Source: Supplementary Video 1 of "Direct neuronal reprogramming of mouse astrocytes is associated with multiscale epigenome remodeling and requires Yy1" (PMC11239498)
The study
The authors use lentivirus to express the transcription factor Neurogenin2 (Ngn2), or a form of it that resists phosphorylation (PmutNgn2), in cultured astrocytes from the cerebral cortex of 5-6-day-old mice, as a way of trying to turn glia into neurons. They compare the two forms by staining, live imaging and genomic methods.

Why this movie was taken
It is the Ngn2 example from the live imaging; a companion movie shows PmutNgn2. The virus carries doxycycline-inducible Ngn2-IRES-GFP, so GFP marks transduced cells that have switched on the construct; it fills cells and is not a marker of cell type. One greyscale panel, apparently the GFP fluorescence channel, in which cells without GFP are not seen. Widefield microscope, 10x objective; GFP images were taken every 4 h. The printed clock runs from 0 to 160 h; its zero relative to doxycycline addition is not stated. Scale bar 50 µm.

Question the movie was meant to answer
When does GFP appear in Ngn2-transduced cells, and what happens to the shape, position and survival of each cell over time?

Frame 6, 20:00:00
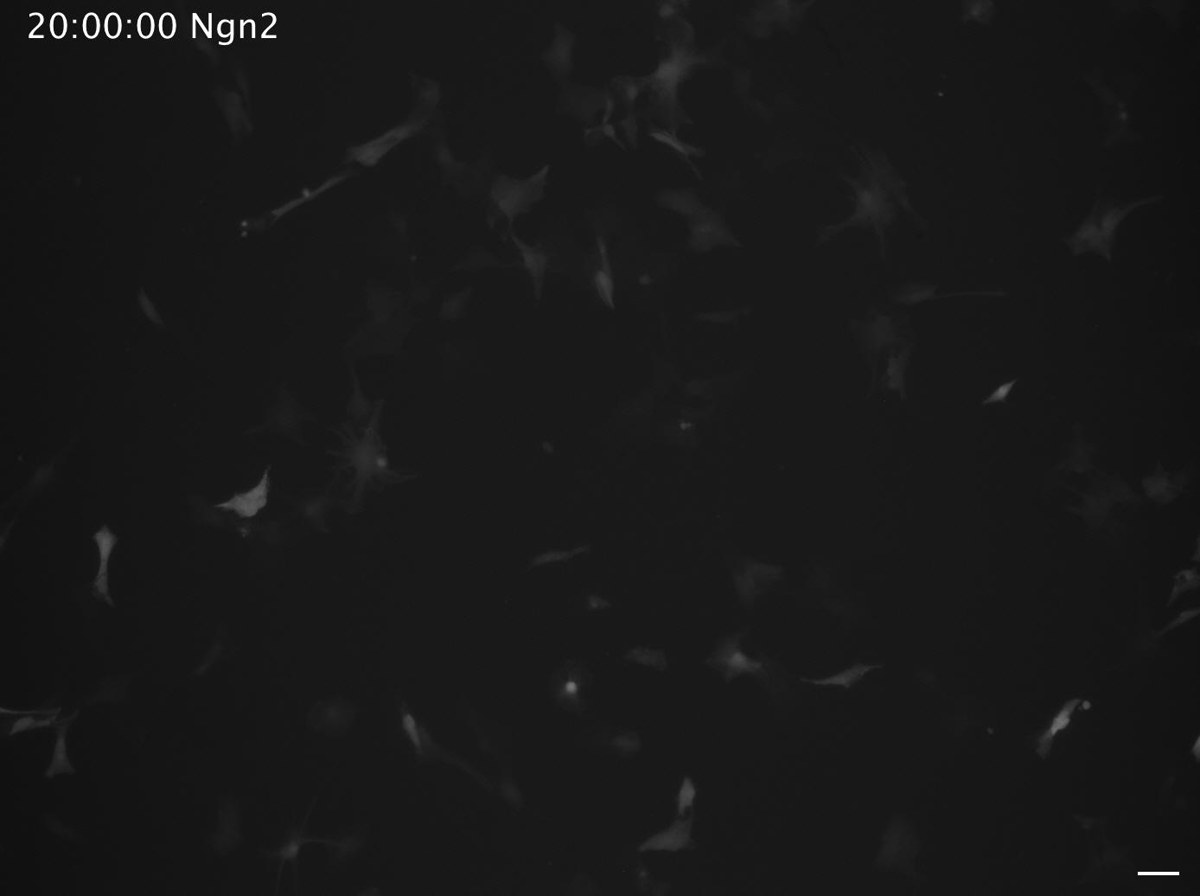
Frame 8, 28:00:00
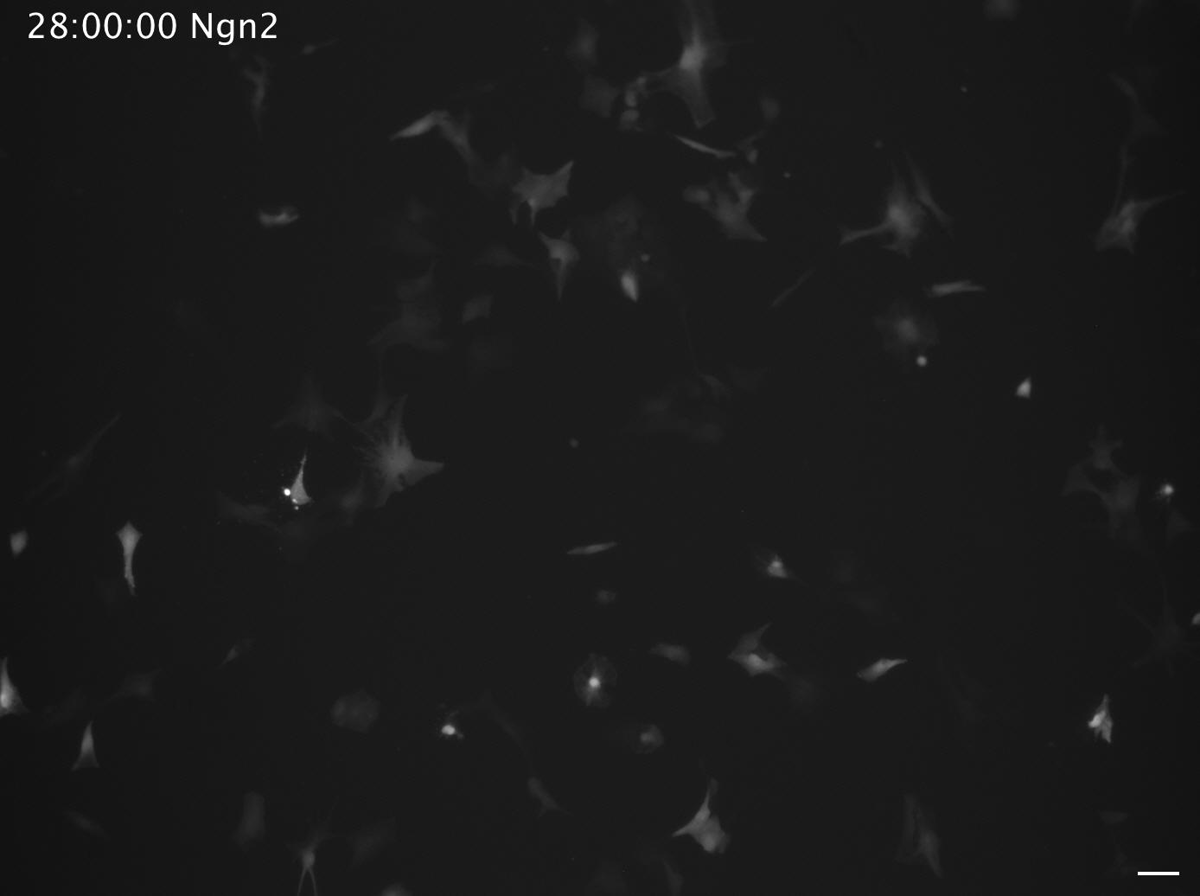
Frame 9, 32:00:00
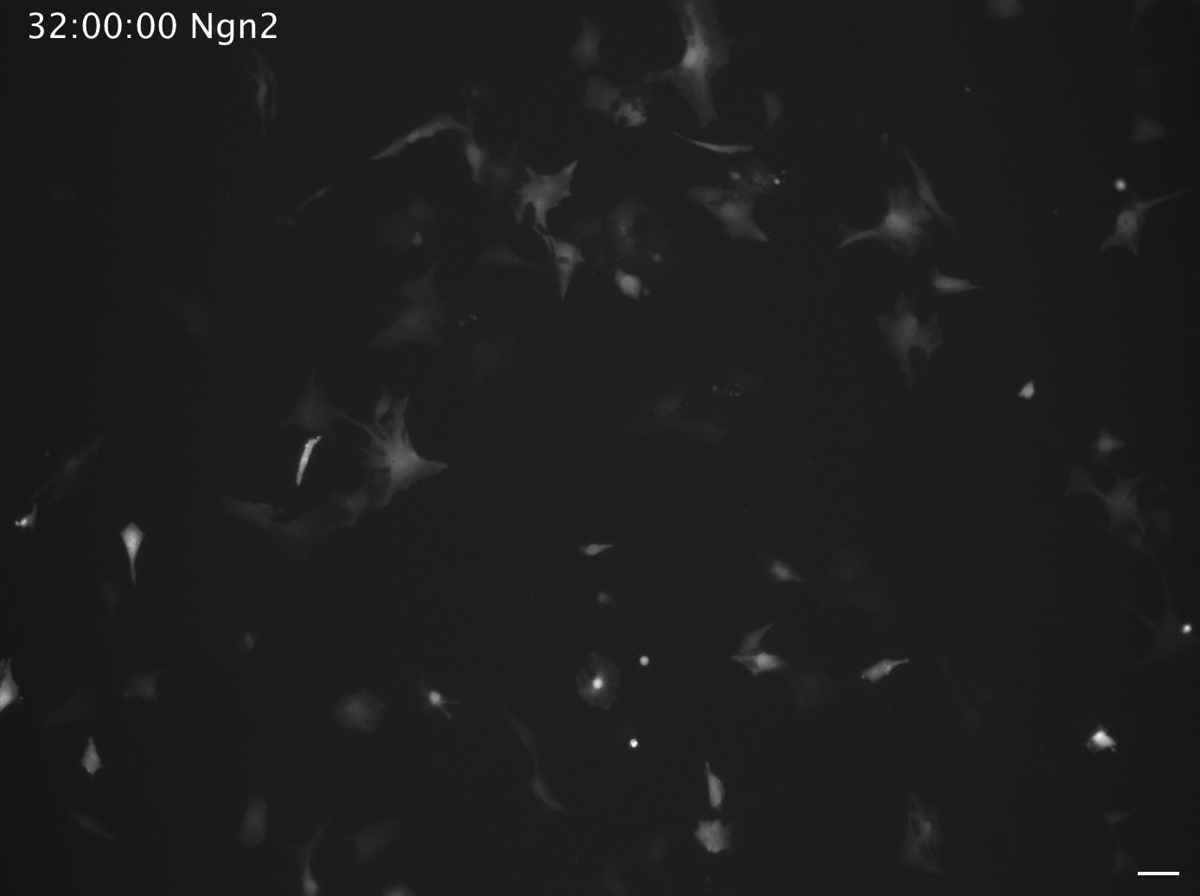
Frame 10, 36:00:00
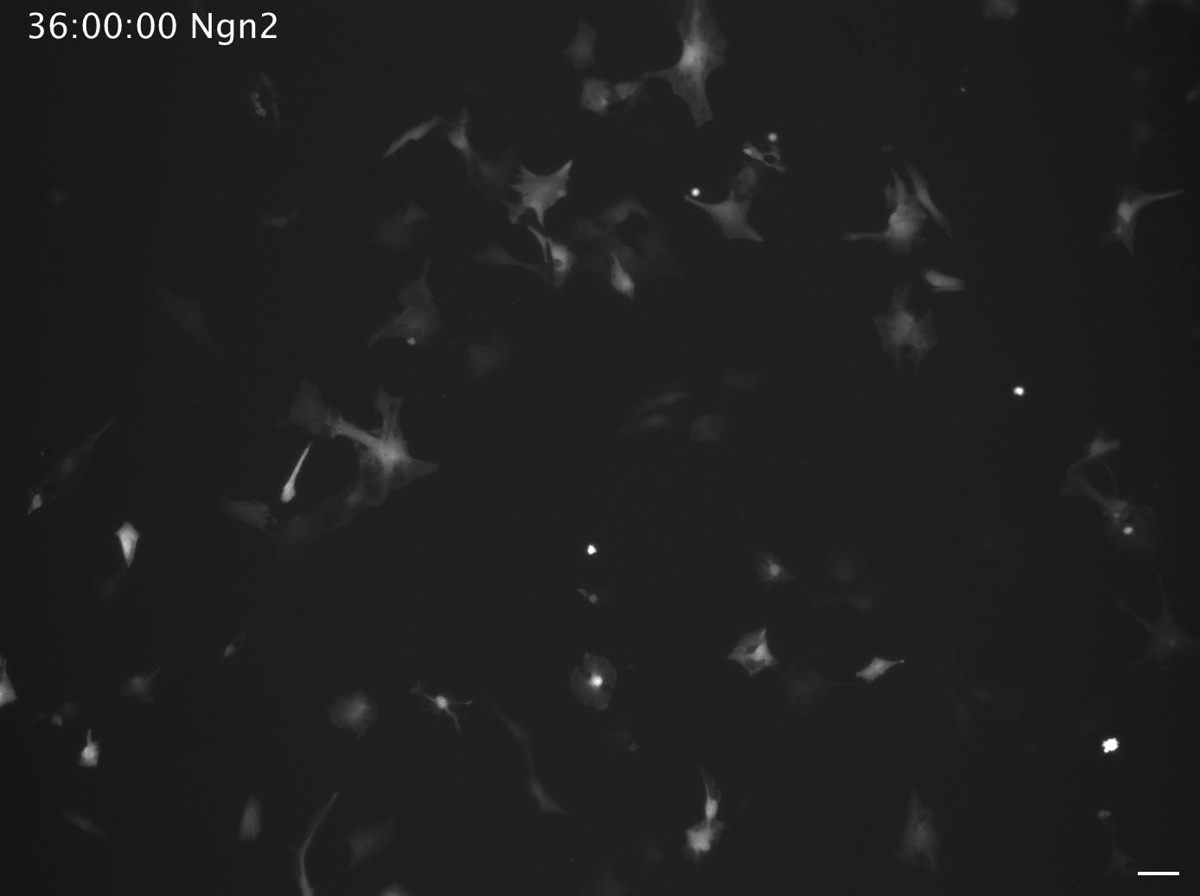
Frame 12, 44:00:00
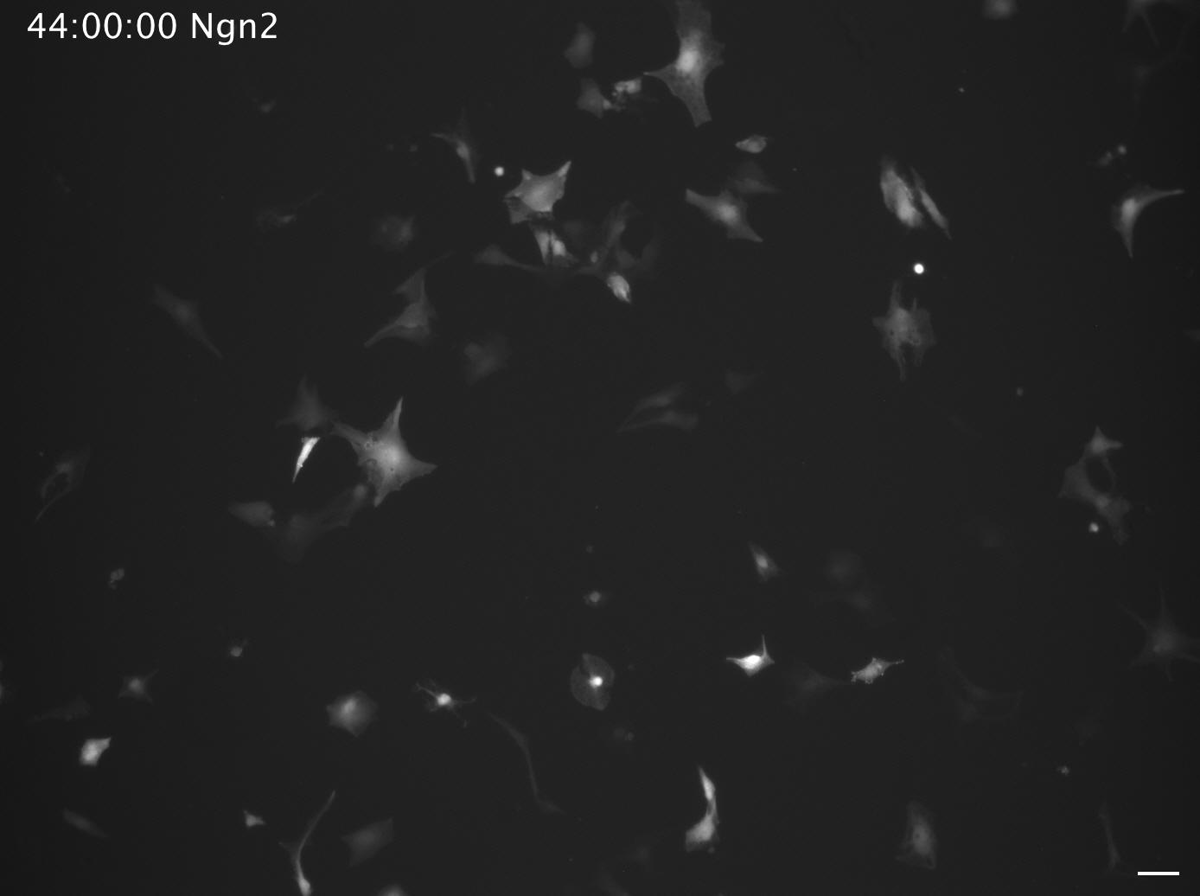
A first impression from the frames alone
A staged route from spread to compact to spiky to thin-processed, better evidence of conversion than the last survivor. Seen: these cells appear as a broad or spindle shape at 20 h, compact bright bodies around 28-56 h, spiky somas at 64 h, ragged crawling cells at 72-80 h, and small somas with thin branched processes from about 92 h. They die by 144-152 h. The surviving neuron-like cell, in contrast, stood where a slender cell already was at 8 h. Inference: if tracking is right, the pair rather than the survivor shows a clear change from a glia-like start, through a long compact stage that resembles pre-death contraction. Compaction would then be a branch point, not simply a sign of death.

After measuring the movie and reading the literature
Two filmed glia shrink, spike, then become neuron-like
Two neighbouring cells given a neuron-making gene shrink into compact bright bodies, turn spiky and grow thin nerve-like processes before dying; the paper already pictures this pair as converting, and most other cells that shrank in a similar way died (8 of the 11 followed).

What cannot be tested comes first. The movie has no neuronal marker, death reporter, fate map or phase-contrast channel, and there is no GFP-only movie. Everything below is about shape.

Both named cells (2 of 2) change as the first reader described. At 12-20 h one is a triangle and the other a spindle, each roughly 800-1200 µm². They brighten and shrink to about 500-600 µm², the right one from 24-28 h, the left from 40-48 h. At 64-68 h both carry short spikes. They are ragged and mobile at 72-88 h, and from 92 h have small somas with thin processes ending in growth-cone-like tips. Both are gone by 148-152 h.

The track is good but not perfect. Two main bodies are present in 21 of 22 frames from 52 to 136 h, merging at 124 h. Against it, the pair's summed brightness falls 21% between 68 and 72 h, the left cell moves 60 µm in one interval, and the left cell is crowded at 32-44 h. I put continuity at about 80%.

Compaction was not a certain sign of death, but it usually preceded it. At 52 h, 9 isolated compact cells were found: this pair re-emerged and 7 died by 80 h. Adding cells found at 44 and 60 h gives 11 distinct cells: 2 re-emerged, 8 died, 1 is ambiguous. The pair's area and brightness fell within the range of the doomed cells. One doomed cell even looked spiky just before collapse. Because the two successes are touching neighbours, they may be one event; a true branch point is untested.

The contrast with the lower survivor is half right. Its early identity is indeed ambiguous, and it lacks the long compact stage, being a 165 µm² spiky ball already at 28 h. Yet it does change visibly, from spindle to ball to branched cell with a long process.

In the PmutNgn2 movie, 26 distinct compact objects gave one possible repeat and no clean one.

The source paper settles most of the novelty. Fig. 1i is a crop of this pair, arrowed from day 3, and Fig. 1j times conversion by process length. Heinrich 2010 had filmed gradual conversion of fate-mapped Neurog2 astroglia. What remains is a small unblinded count of compact-cell fates, useful as a caution against scoring every shrunken cell as dying, not a finding.

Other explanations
1. Identity swap: other cells arrived and the original pair died (about 12%). For: 4-h gaps, the 21% brightness drop, the 60 µm step, contact at 80 h. Against: two bodies in 21 of 22 frames; the one death ball nearby, at 64 h, coincides with loss of a dim arched neighbour while both cells remain visible.
2. The pair were progenitors or neuroblasts, not astrocytes, at the start (about 25%; compatible with the shape change). For: narrow outlines at first GFP. Against, weakly: areas of 800-1200 µm² at 12-20 h. GFP cannot decide.
3. The pair are better evidence than the lower survivor (about 45%). For: the survivor's link to the slender cell at 8 h is ambiguous because two slender bodies overlap at 12-24 h, and it shows no long glia-sized compact stage: it is already a 165 µm² spiky ball at 28 h. Against: it too goes from spindle (20-24 h) to spiky ball (28 h), branched soma (36 h) and long process (52-56 h), so a change of shape is visible there as well.
4. Pure dying contraction misread as neurites: rejected (under 3%); processes extend, retract and re-extend for about 50 h.
5. Focus or display artefact (under 3%): neighbouring cells stay sharp and stable.

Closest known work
Nearest outside paper opened: PMC2872647 (Heinrich 2010; passages; videos not viewed). Same: single-cell time-lapse of Neurog2-expressing postnatal cortical astroglia becoming neurons over about 4-5 days, 'gradual metamorphosis', dead cells marked. Differs: genetic fate mapping, retrovirus or transfection. What is left: a small count of compact cells' fates (2 re-emerged, 8 died, 1 ambiguous), not found in the passages read, and without markers. PMC11239498 (source, opened): pictures the same pair as converting; no fate count. PMC4509553 (passages): Neurog2-ERT2 astroglia, conversion by shape and βIII-tubulin; transcriptional. PMC11282629 (passages): Ngn2+Pax6 astrocytes, single-cell RNA, apoptosis and oxidative-stress terms; no tracking in passages read. Gascon et al. (cited by the source for its criteria) was not found and not opened, so earlier description there is not excluded.

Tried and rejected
Skeleton end count as a branch measure: stayed at 2-5 and missed visible thin processes, so no branch number is given. Stretched frames (right cell, 96 and 104 h) are not soma areas. Automatic tracking of the rod cell C2 and parts of the survivor jumped to neighbours; C2 dropped, survivor used only where locked on (28, 36-52 h). The size rule is imperfect: at 44 h it missed the left cell, and it also picks nuclei or cores of spread cells and pieces of crowded clusters, which I excluded by eye. Fates were read by eye, unblinded. Withdrawn from my first version: 'no brightness jump', and 'the survivor ran the same route' (it lacks the long compact stage).

